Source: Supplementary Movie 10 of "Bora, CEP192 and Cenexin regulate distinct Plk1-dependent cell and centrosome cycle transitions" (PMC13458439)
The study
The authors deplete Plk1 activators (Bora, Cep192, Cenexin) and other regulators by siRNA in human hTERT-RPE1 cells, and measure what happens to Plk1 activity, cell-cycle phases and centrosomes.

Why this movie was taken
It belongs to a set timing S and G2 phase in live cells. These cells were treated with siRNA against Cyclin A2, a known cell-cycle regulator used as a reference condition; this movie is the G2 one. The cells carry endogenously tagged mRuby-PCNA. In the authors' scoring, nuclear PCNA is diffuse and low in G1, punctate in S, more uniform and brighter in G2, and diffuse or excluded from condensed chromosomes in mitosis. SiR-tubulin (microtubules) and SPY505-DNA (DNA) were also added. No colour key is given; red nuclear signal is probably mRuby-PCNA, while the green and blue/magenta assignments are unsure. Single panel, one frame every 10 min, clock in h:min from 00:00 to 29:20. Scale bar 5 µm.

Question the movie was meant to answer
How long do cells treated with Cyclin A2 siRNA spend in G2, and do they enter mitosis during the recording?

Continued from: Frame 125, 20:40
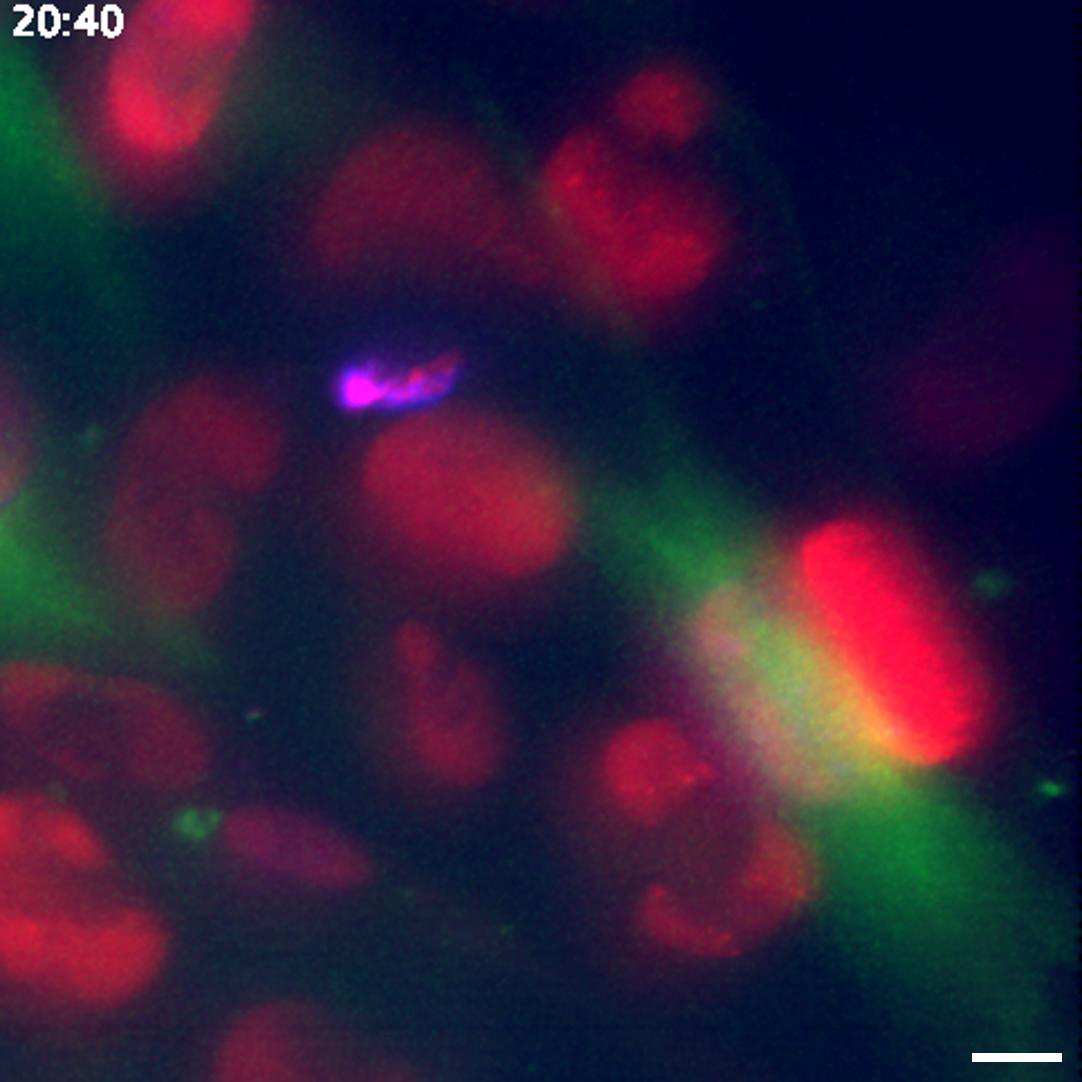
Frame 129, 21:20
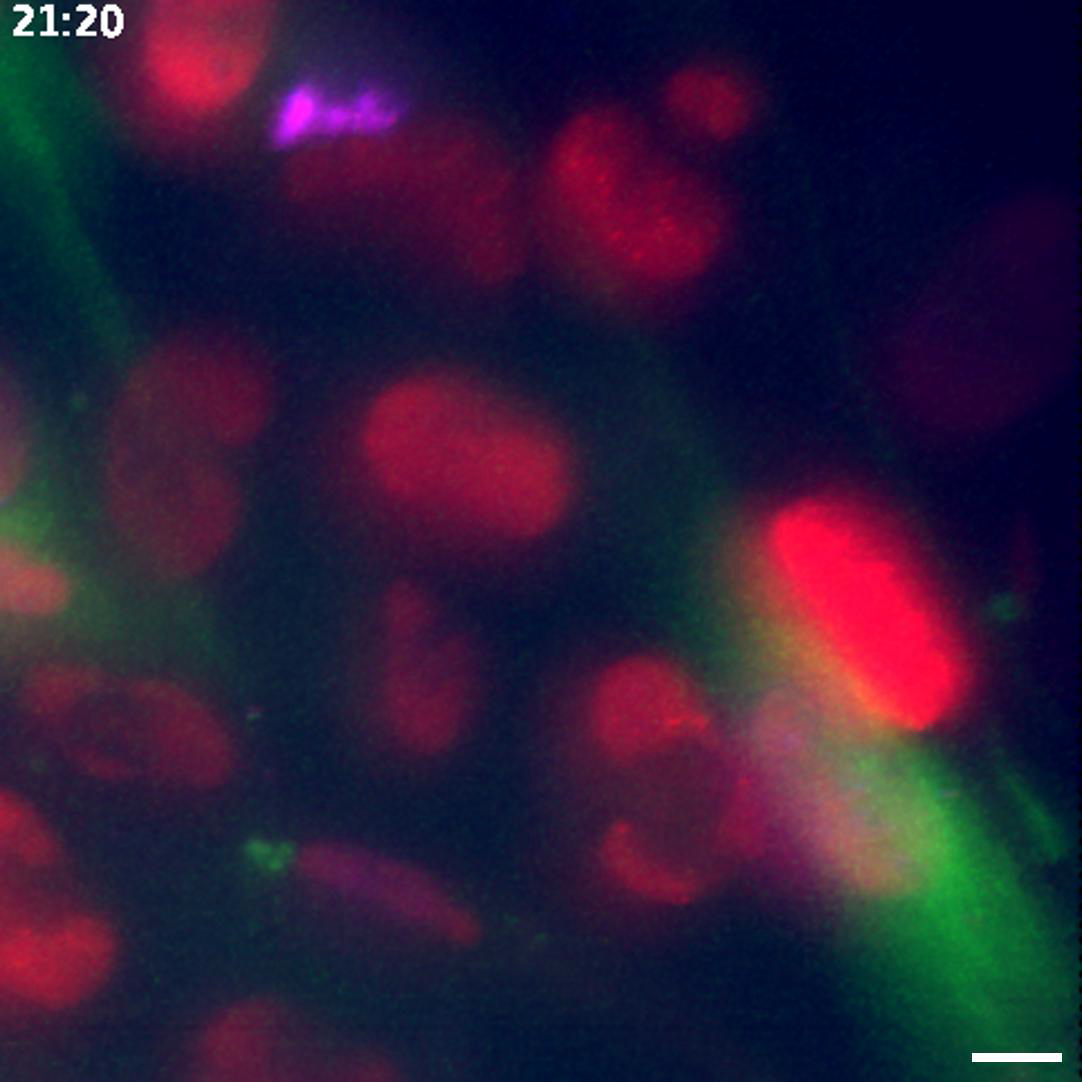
The central cell is still in interphase and finishes withdrawing its rear. Its nucleus slides about 6 µm away from the bright nucleus, which drifts about 2 µm the other way, as do several neighbours. The microtubules behind it fade almost entirely while those ahead stay dense, as expected if actomyosin retracts the tail. Its nucleus stays intact, without condensation or spindle. Counted from the loss of its last clear focus at about 05:10, its G2 is now 16 h 10 min, still fitting arrest or exit from G2.

The kidney-shaped nucleus keeps specks beside its indentation, so its replication or repair is not clearly finished. The top lobed nucleus shows a wider gap to its small lobe, probably a broken neck or micronucleus, without condensation. A slender nucleus at lower left advances about 6 µm and stretches, probably squeezed as its cell migrates.

The condensed DNA fragment drifts another 15 µm, slowing without dividing, which further supports loose debris.

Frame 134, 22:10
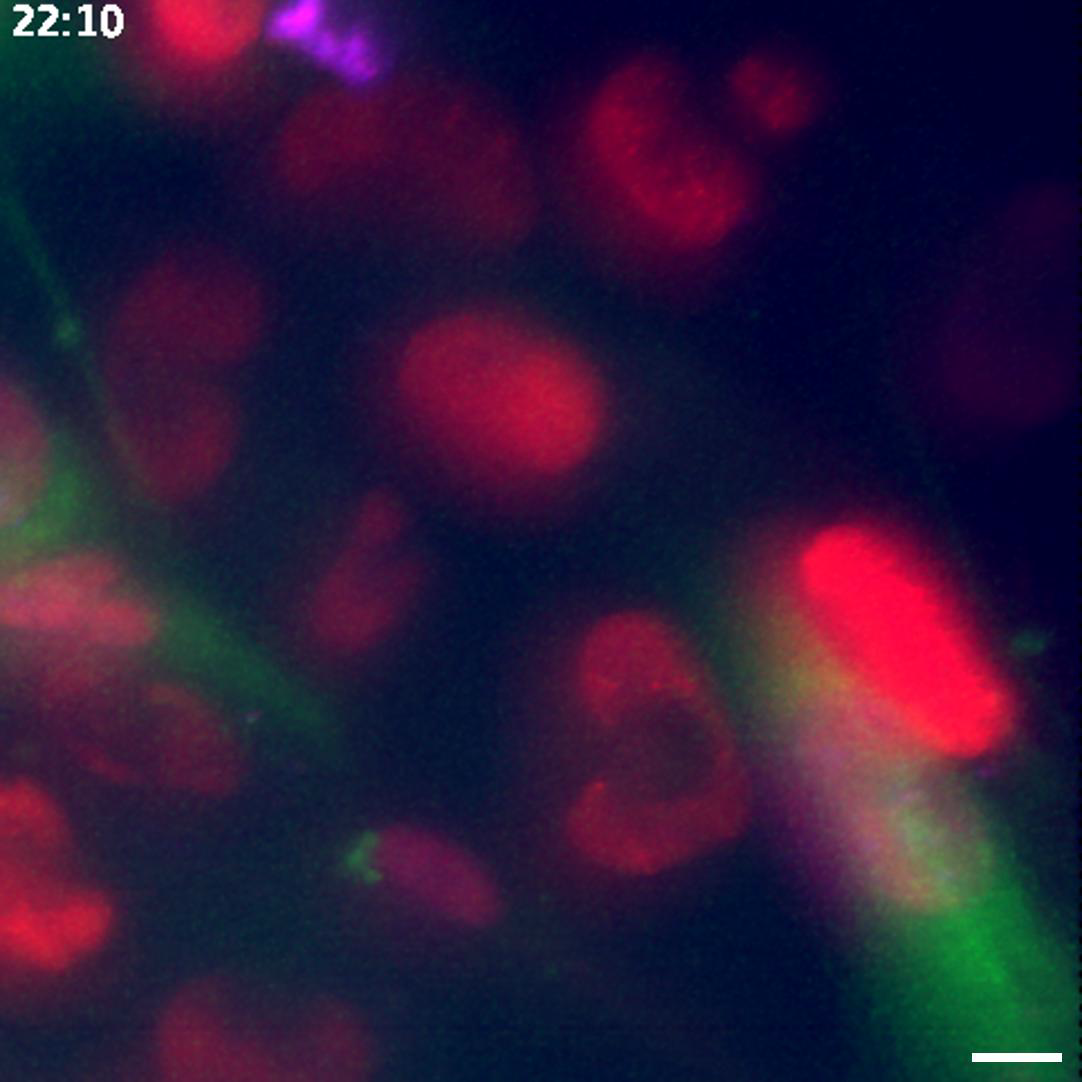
No cell enters mitosis in this interval, and the central cell stays in interphase while its migration slows. Its nucleus and the overlapping bright one now advance together by only about 3 µm, and its microtubules stay dense ahead with little left behind. Counted from the loss of its last clear focus at about 05:10, its G2 is now 17 h.

The kidney-shaped nucleus keeps its PCNA specks, both beside the indentation and at the tip of the facing arm, at much the same contrast as at 21:20. Slow replication or repair is therefore still under way. As the central nucleus moves off its edge, its C shape becomes clearer.

The slender nucleus draws its rear in about 4.5 µm and broadens, supporting recovery from squeezing. A microtubule-rich process from another cell extends about 8 µm, with a nucleus following. The top lobed nucleus and its small body turn while keeping their spacing, as expected for a micronucleus or tethered lobe in one cell.

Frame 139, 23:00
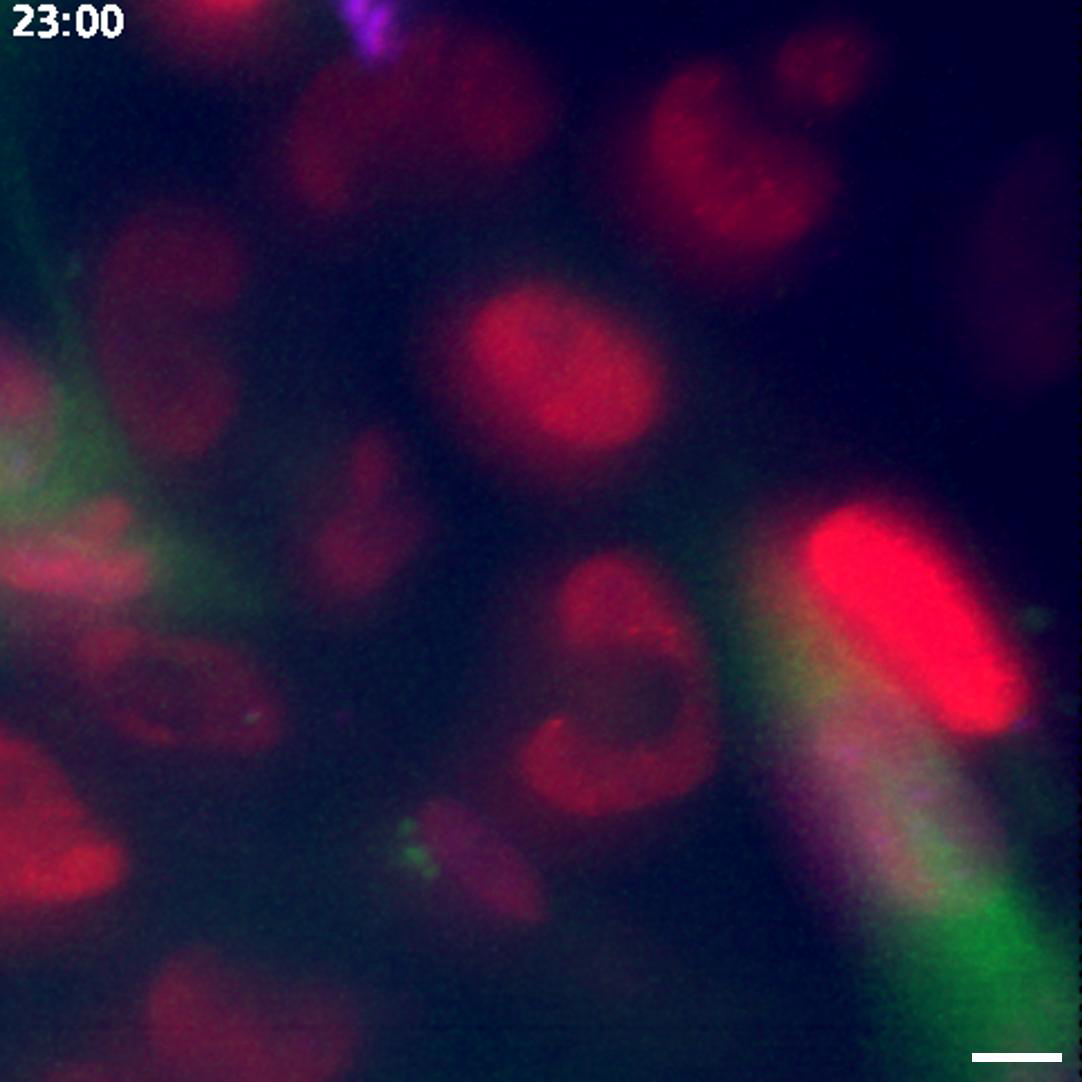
No cell enters mitosis over these 50 minutes, and the central cell's migration has nearly stalled. Its nucleus stays beside the bright one, which shifts only about 1 to 2 µm, and its microtubules remain a dense interphase bundle ahead of the nucleus. Counted from the loss of its last clear focus at about 05:10, its G2 is now 17 h 50 min.

The kidney-shaped nucleus drifts about 4 µm and keeps distinct PCNA specks along its indentation and at the tip of one arm, so slow replication or persistent repair has not ended.

The microtubule-rich process that had been extending on the opposite side reaches farther until about 22:40, then its tip is lost within ten minutes and it is roughly 10 µm shorter by 23:00. Microtubule depolymerization with actomyosin retraction would explain this, as when a cell abandons a protrusion. The top lobed nucleus and its small body move together, and its PCNA specks persist.

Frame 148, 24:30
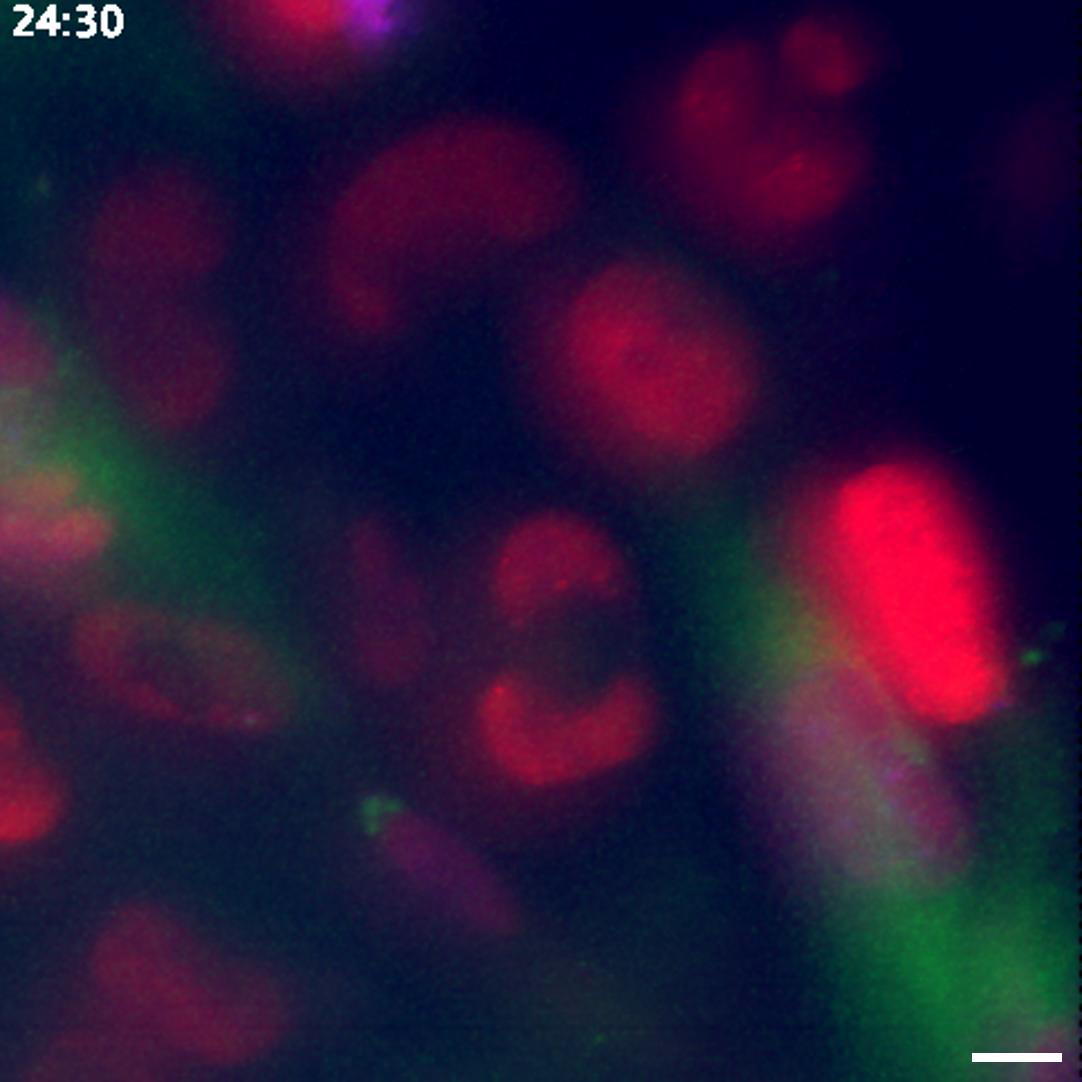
No cell enters mitosis in these 90 minutes, and the central cell probably starts to repolarize. Microtubules build up gradually on the side where its tail had been withdrawn and reach a few micrometres past the bright nucleus, while the dense bundle ahead remains. This fits a new rear protrusion, although the array could belong to the bright-nucleus cell, whose nucleus turns roughly 20° as if pulled by its cytoskeleton. Counted from the loss of its last clear focus at about 05:10, the central cell's G2 is now 19 h 20 min.

The kidney-shaped nucleus moves about 3.5 µm as the bridge joining its arms fades, leaving a cap facing a crescent. This is not anaphase: both parts keep PCNA and specks, without chromosome condensation or a spindle. The bridge is probably thinning or leaving focus, and slow replication or repair persists.

The opposite process thickens and extends again after 23:40, so its earlier retraction was temporary. The top lobed nucleus becomes more deeply indented, probably through cytoskeletal forces.

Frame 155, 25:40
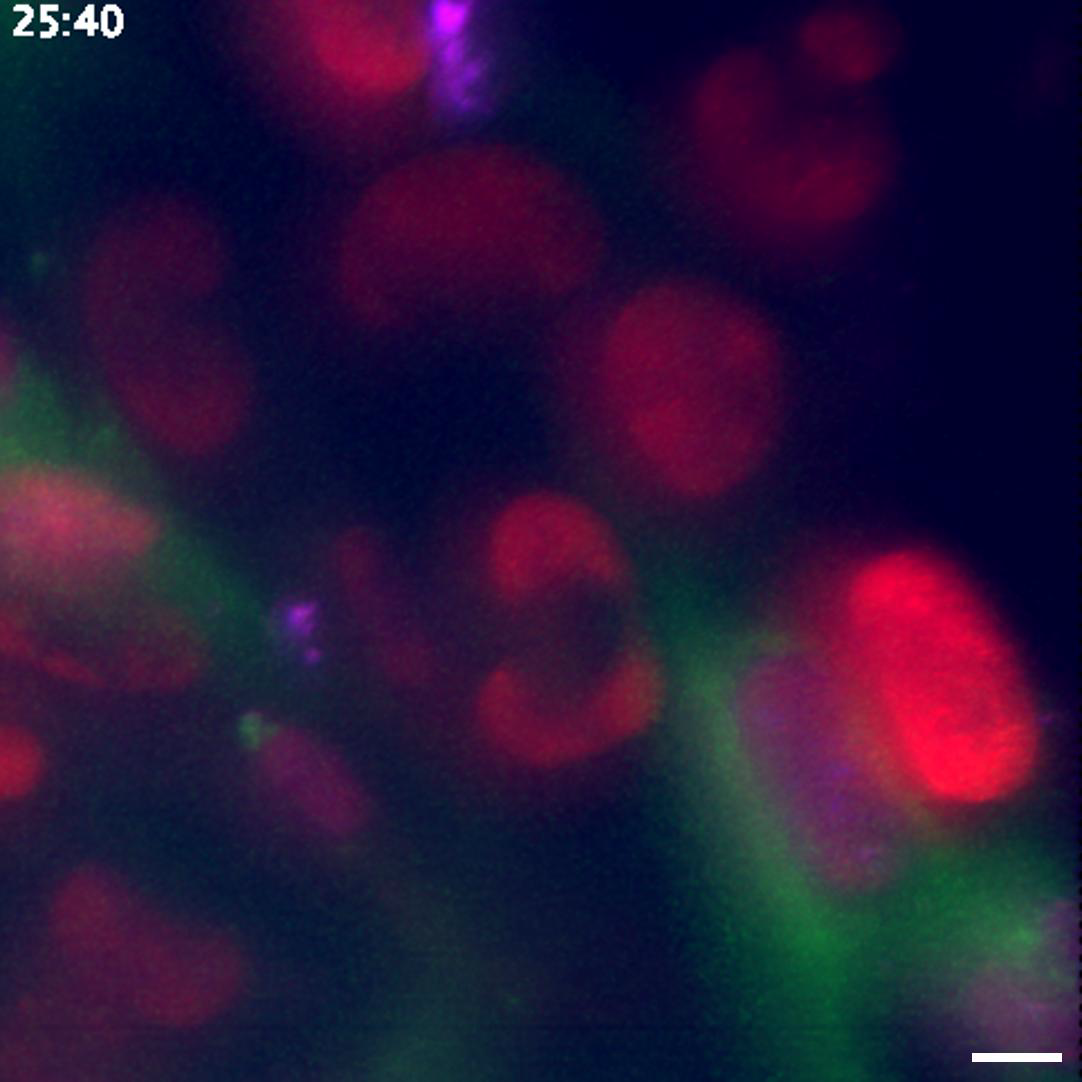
No cell enters mitosis in these 70 minutes, and the central cell's microtubules rearrange around its nucleus. Some now run along the flank facing away from the bright nucleus, joining the array still dense ahead, which suggests continued repolarization. Counted from the loss of its last clear focus at about 05:10, its G2 is now 20 h 30 min.

The bright nucleus moves about 5 µm and broadens while its PCNA dims and becomes mottled, especially after 25:00. Flattening would explain this, though focus may contribute. Its earlier smoothness was therefore probably saturation, and is weak evidence for G2 entry.

In the kidney-shaped nucleus, the bridge between its arms becomes visible again, confirming one indented nucleus; its specks are fainter, without clearly ending replication or repair.

A slender nucleus travels about 8 µm and shortens, following a cluster of three or four granules that take up the tubulin dye. Such a cluster, with no microtubules radiating from it, looks more like vesicles or aggregates than a centrosome. Cytoskeletal pulling would still explain the movement. Intense DNA clumps moving nearby are probably dying-cell debris, not mitotic chromosomes.

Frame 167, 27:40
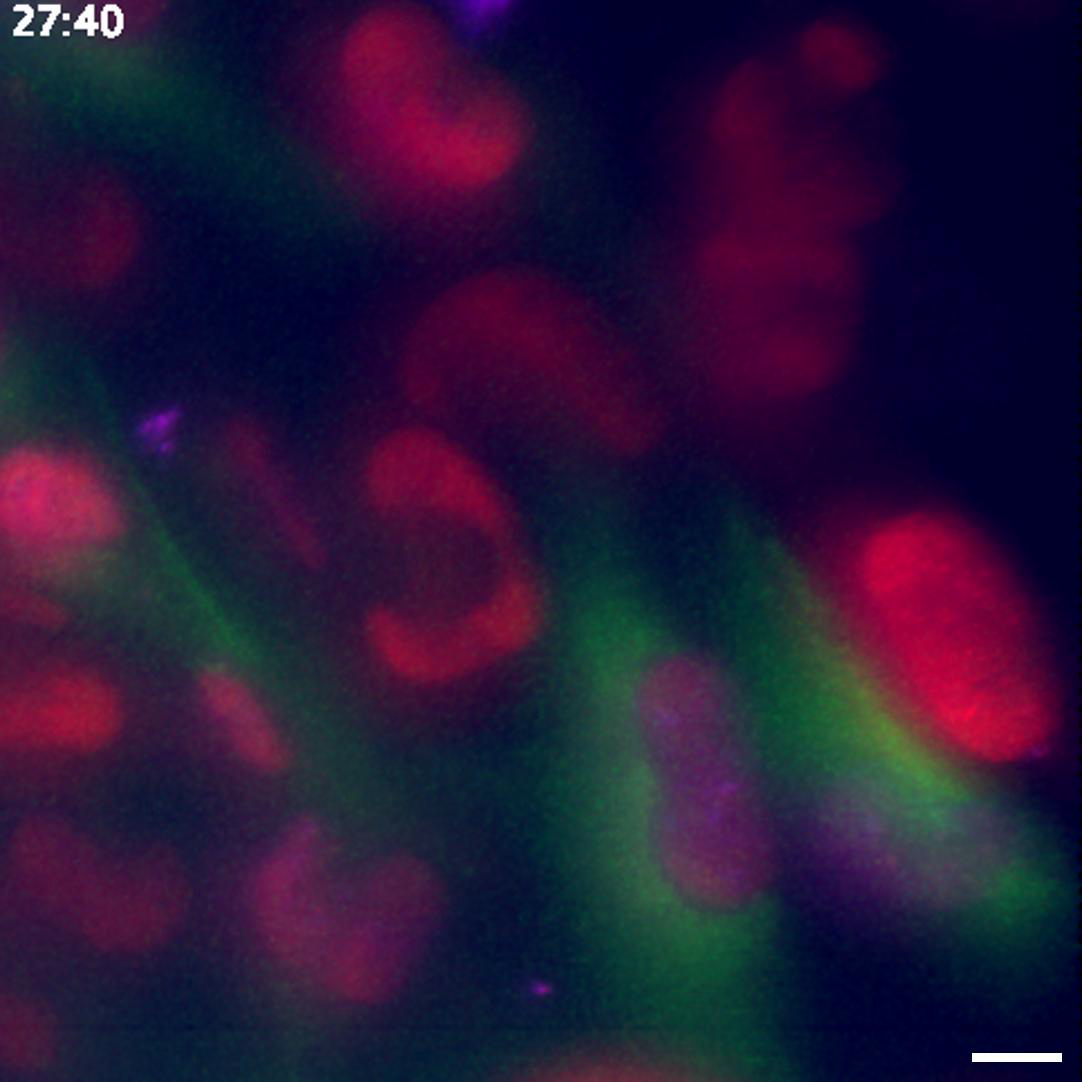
No cell enters mitosis over these two hours, and the central cell separates from the bright-nucleus cell. Its intact nucleus shifts about 6 µm away and becomes slightly waisted, probably through cytoskeletal squeezing; it shows no condensation or spindle. Counted from the loss of its last clear focus at about 05:10, its G2 is now 22 h 30 min. Sustained arrest or exit from G2 still fits.

Another indented nucleus travels roughly 11 µm in behind a tubulin focus, probably its centrosome. From 26:20, microtubules fan from there into a tapered process along the bright nucleus, suggesting centrosome-led migration. Part of the dense array I assigned to the central cell therefore probably belongs to this newcomer.

The kidney-shaped nucleus moves about 8 µm and its bridge becomes more continuous, while its specks sink close to the background texture by 26:40; its replication or repair may be ending, though focus could contribute. The round nucleus slides against or over the top lobed nucleus by 27:40, so their apparent joining is overlap, not division.

